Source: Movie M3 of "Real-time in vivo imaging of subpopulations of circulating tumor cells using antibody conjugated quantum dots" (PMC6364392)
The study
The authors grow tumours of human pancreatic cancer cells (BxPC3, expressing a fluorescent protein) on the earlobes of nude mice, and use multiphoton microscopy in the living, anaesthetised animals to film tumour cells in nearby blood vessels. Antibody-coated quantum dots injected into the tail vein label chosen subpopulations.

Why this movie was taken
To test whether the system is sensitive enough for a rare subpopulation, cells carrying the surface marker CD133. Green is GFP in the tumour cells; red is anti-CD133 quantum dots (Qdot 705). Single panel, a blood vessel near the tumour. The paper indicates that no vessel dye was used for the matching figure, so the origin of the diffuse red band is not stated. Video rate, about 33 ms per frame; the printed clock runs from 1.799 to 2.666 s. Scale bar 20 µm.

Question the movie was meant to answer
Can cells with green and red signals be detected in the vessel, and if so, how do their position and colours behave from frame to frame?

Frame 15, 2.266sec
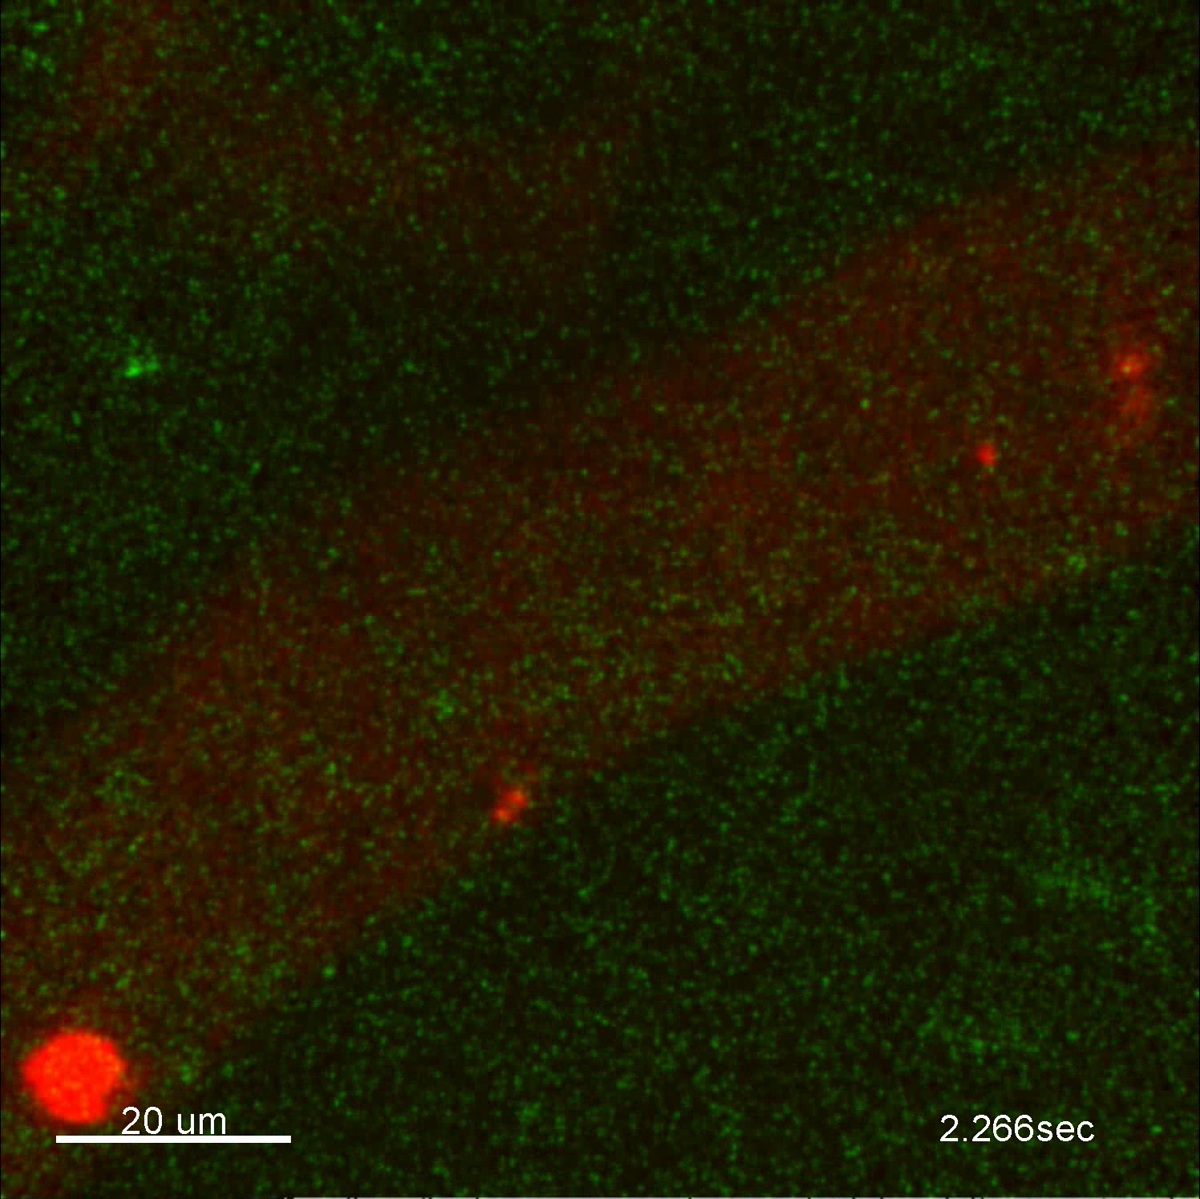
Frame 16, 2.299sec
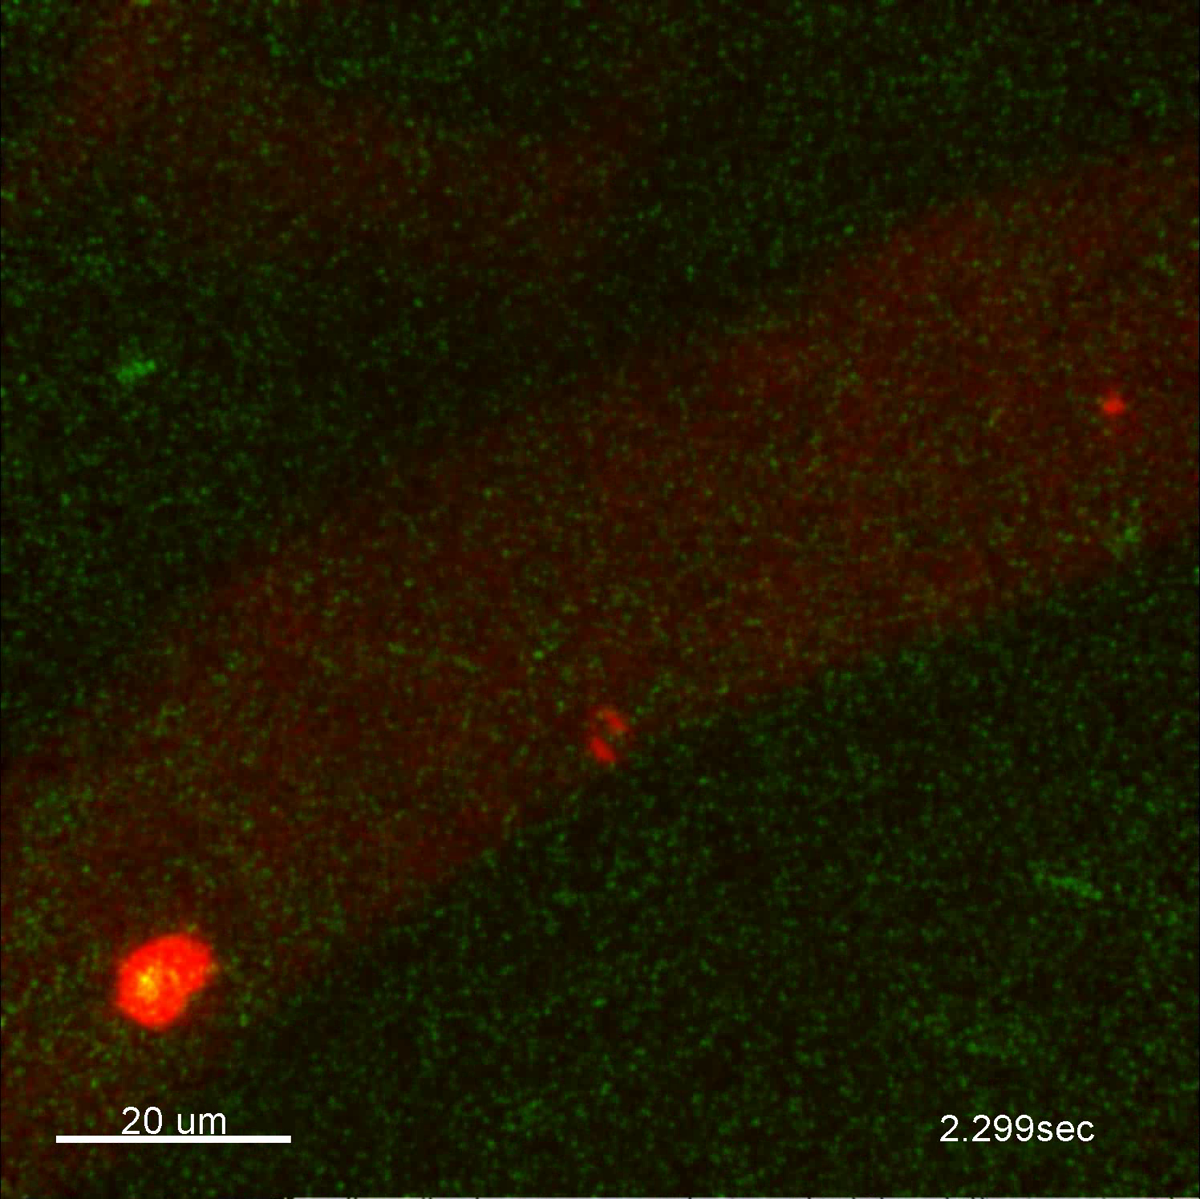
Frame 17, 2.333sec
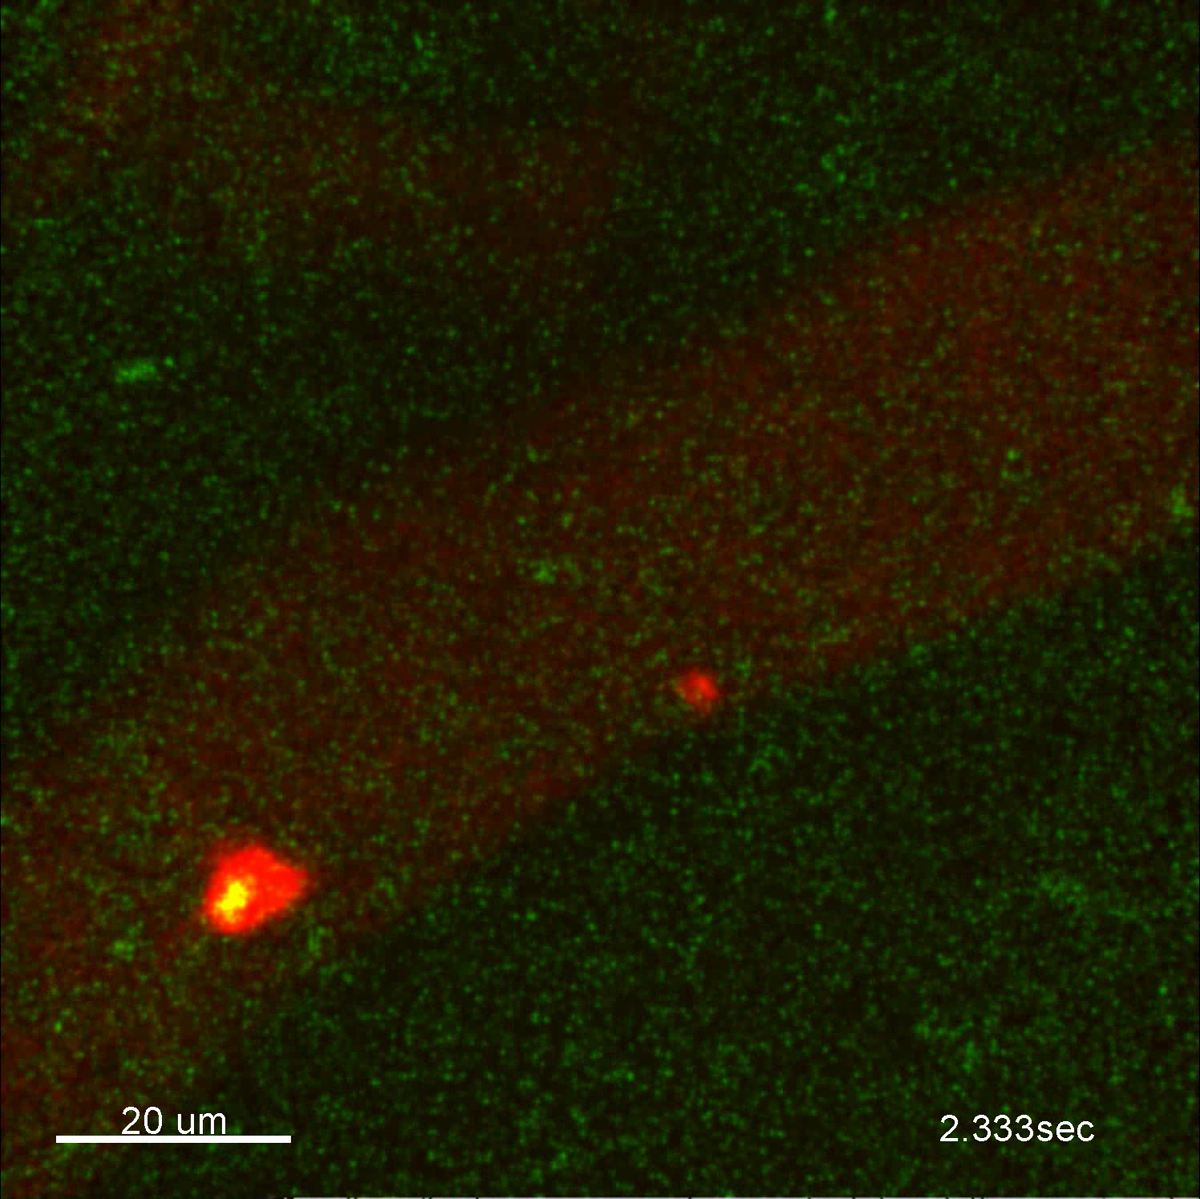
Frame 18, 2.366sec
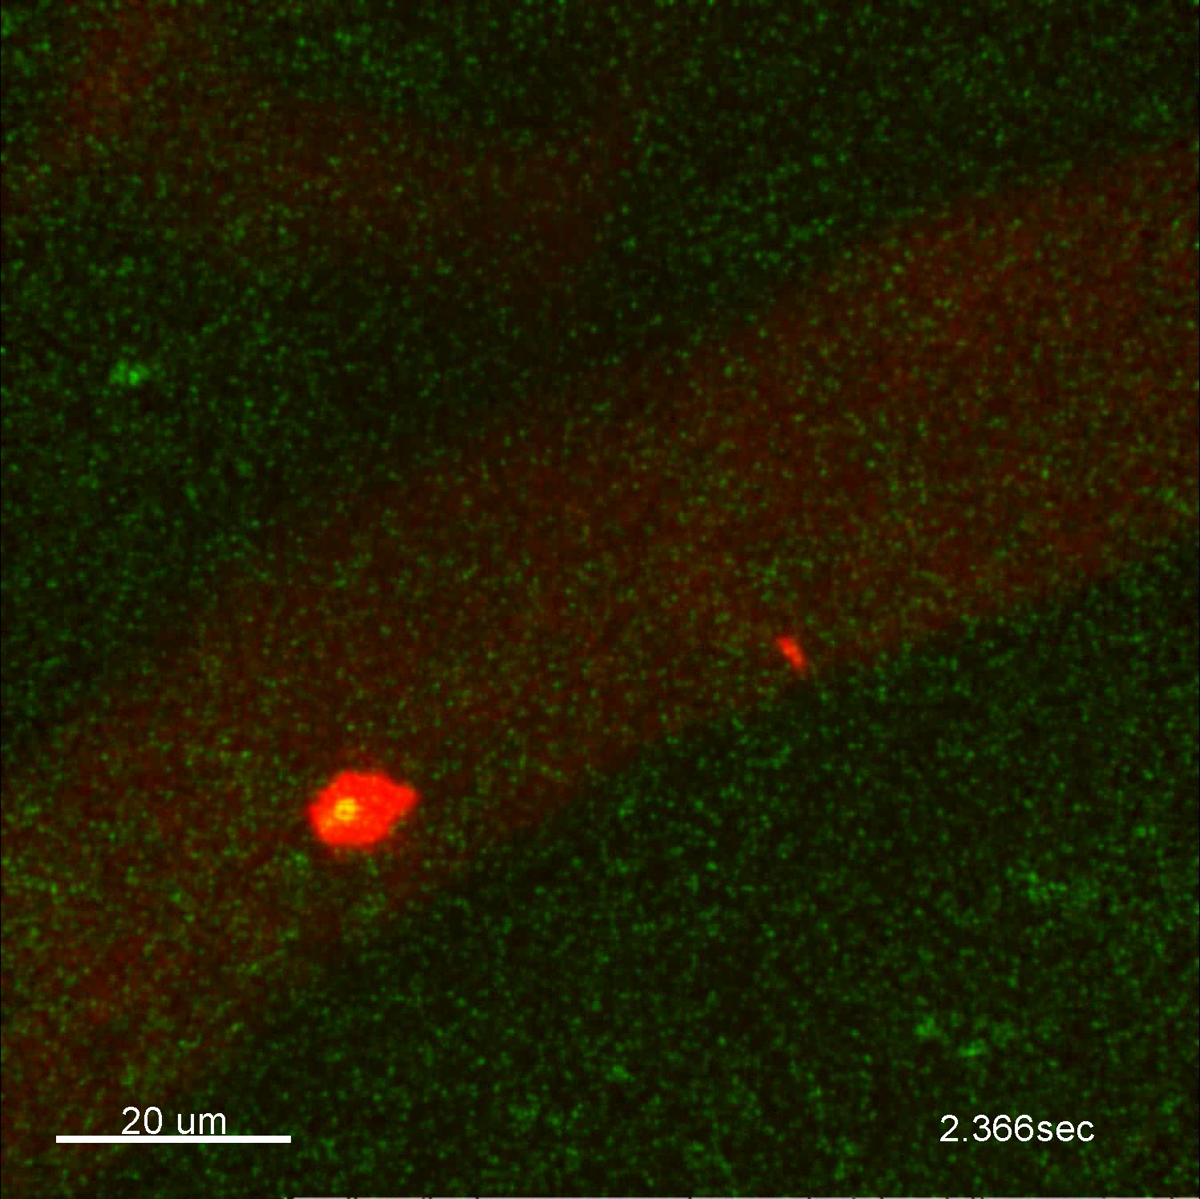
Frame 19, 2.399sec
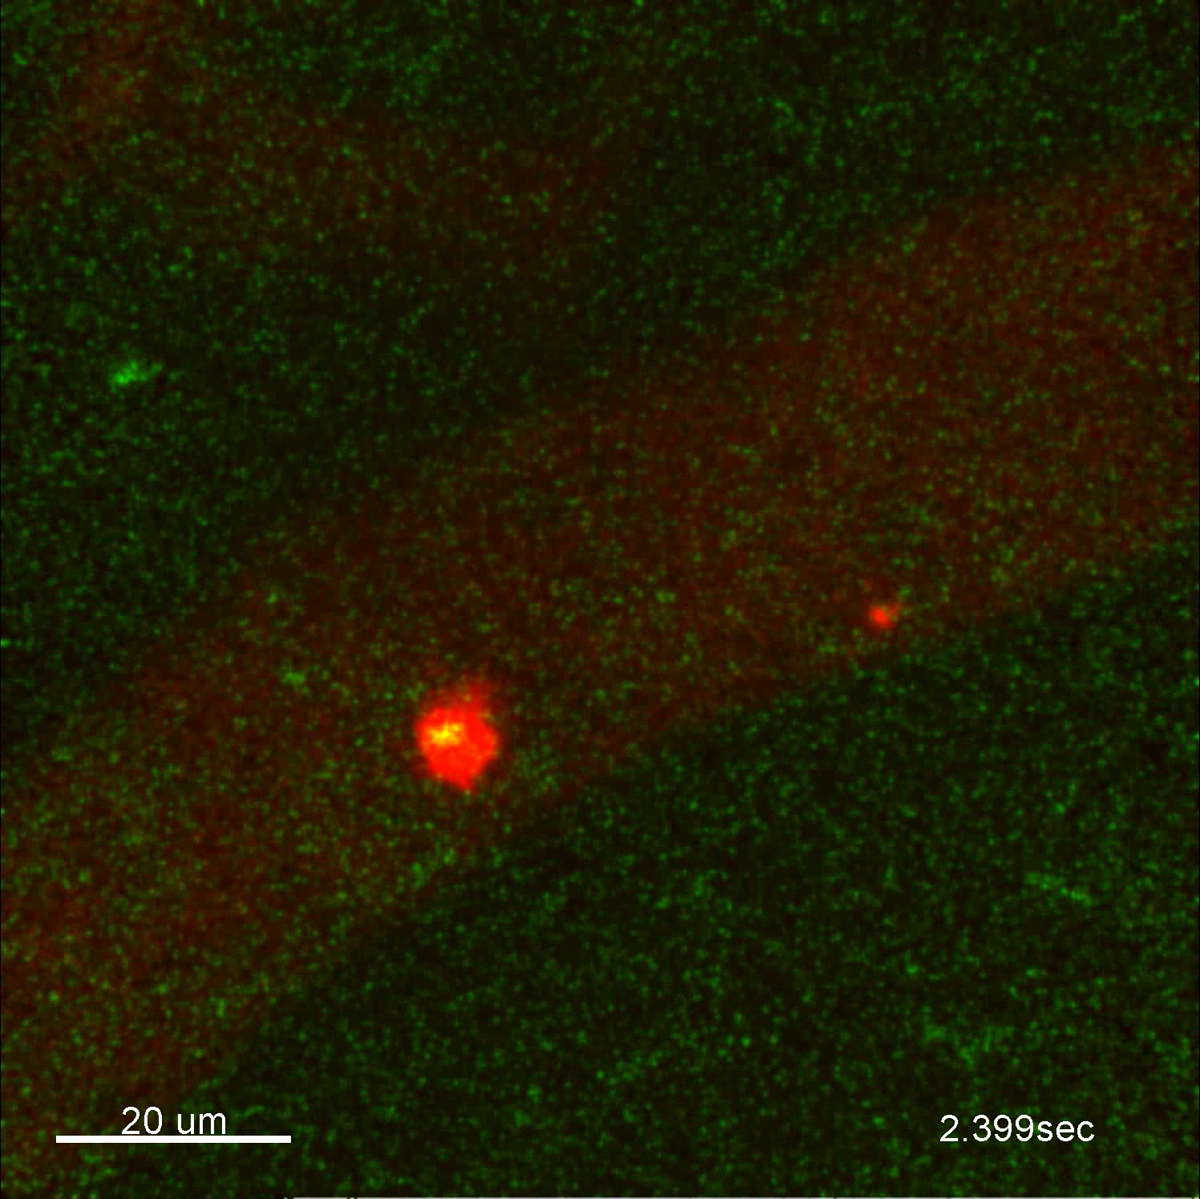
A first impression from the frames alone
The double-positive body shows GFP only as a small patch that appears, shrinks and is lost while the dots stay bright. Seen: at 2.266 s the body is already saturated with dot signal but has no distinct GFP. An off-centre GFP patch about 2-4 µm across travels with it from 2.299 to 2.433 s, brightest at 2.333 s. From 2.466 s to exit only speckle remains. Known: cytoplasmic GFP normally spreads through a cell and cannot be lost and regained in 33 ms. Inference: a small GFP compartment turned or drifted through the imaging plane. It could be tumour debris inside a dot-labelled phagocyte, a dim tumour cell cut thinly, a dying cell with condensed GFP, or a tumour fragment attached to another cell. This bears directly on whether double colour alone identifies a CD133-positive tumour cell.

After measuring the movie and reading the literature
"Tumour cell" is green only in one spot
One body in a mouse blood vessel that was called a CD133-positive tumour cell shows its green tumour signal only as a spot about 2 micrometres wide in five video frames, so two colours alone do not prove what kind of cell it is.

The first reader's description holds, for one body in one movie. What that body is cannot be tested here: there is no depth imaging, unclipped red channel or leukocyte marker, and no bare-dot control is described for CD133.

A red body 8-10 µm across crosses the lumen at about 0.3 mm/s. On entry it is saturated red without green above speckle. One frame later a patch about 2 µm wide sits off-centre, 23 SD above background. It peaks at 31 SD in frame 17, is still 23 SD in frame 20 and is at noise in frame 21: five of twelve frames. The rest of the body is then no greener than surrounding blood. A static green spot and the frame average stay steady, so gain loss or bleaching is not the cause.

Does the body turn? From frame 17 to 20 the patch moves clockwise about it, 19-22° per frame relative to travel, the direction flow shear predicts. But from frame 16 to 17 it moves 18-23° the other way at every threshold, and at the two highest thresholds the last step reverses slightly. Steady tumbling is therefore suggested, not shown. The red outline is smaller in green frames than in the others in 30 of 30 pairs at low thresholds, narrowly, and in 25-27 of 30 at higher ones. This fits a change of optical section, which in-plane turning alone would not give; depth change is inferred.

A smaller red body has weak green in 2 of 10 frames, 7 and 9 but not 8, frame 9 being marginal. Its green does not follow red. Since red is clipped, a broad-spectrum hot spot is not wholly excluded.

The paper already states that green disappears and reappears and reads it as rapid rolling on the vessel. The body moves about as fast as other particles and lies away from the wall, so rolling on the wall is a poor fit. Fig. 7 shows only frames from the green-positive window, and Fig. 6's bare-dot control concerns CD24 on tumour tissue. What the paper leaves out is that green occupies only a small part of the body. Evenly spread cytoplasmic GFP is a poor fit; condensed GFP in a dying tumour cell, debris in a phagocyte or an attached fragment all remain.

Circulating host cells carrying tumour material and off-target labelling of blood cells by injected probes are known. The other movies cannot test the point. This is a sound caution about two-colour identification, not a new phenomenon.

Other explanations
Probabilities 1-3 concern what the body is and include its uncertainty; 4-6 concern how the patch arises.
1. Intact tumour cell. With evenly spread GFP about 0.15: no measurable green in the rest of the body although its red outline is in plane. A dying or blebbing tumour cell with condensed GFP: about 0.2.
2. Host phagocyte loaded with dots, holding tumour debris or an autofluorescent granule: about 0.35. Size and saturated red fit; no direct evidence.
3. Fragment, platelet or dot aggregate attached to another cell: about 0.2. Faint green-only specks do travel in this lumen (10-14 SD against 27-47 for the patch).
4. Separate particle passing over the body: under 0.1. It co-moves for five frames. The speck beside the body in f21-23 extrapolates back to a weak separate speck in f20, not the patch; that f20 speck is only 6.5 SD.
5. Red spill into green: about 0.1. Fully saturated red in f15 and f21-26 has no green, and the small body's green does not follow red; clipping hides a local broad-spectrum hot spot.
6. Gain change, bleaching or file artefact: under 0.03 (static spot).

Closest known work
Nearest: PMC6364392 (source, opened): same event, read as a rolling double-positive tumour cell. Left as new: green covers only about 2 µm of an 8-10 µm body, and the measured onset, offset and turning; n = 1.
PMC9405966 (opened at passages): review of circulating macrophage-like cells carrying tumour material in vesicles and of tumour-immune hybrids; in a mouse melanoma model hybrids were 90% of disseminated tumour cells in blood. Same: tumour signal in or with a host cell. Differs: patient macrophage-like cells are 25-300 µm, larger than this body; in the passages read they are found in collected blood.
PMC12842603 (opened at passages): injected targeted fluorescent agents label non-cancer blood cells and give false counts. Differs: small-molecule agents, not quantum dots.
PMC6321227, PMC4022335, PMC3292839 (listings only): dots in vessels, monocytic cells or microglia.

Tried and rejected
Steady clockwise tumbling across all five frames: not upheld, as the f16-17 step goes the other way at every threshold. A clean area split between green-on and green-off frames: holds only in the outer contours. Passing or detaching particle; gain loss and bleaching; proportional spill. M4 as a GFP size control: its green objects are drawn. A check returned nothing; the null in a check included bright static features or text and was redone; a check failed, and a check is the valid null. F15 and f26 areas in checks are affected by scale bar or edge; f15 was remeasured in checks. A double-length step of the small body between f9 and f10 suggests a dropped frame.

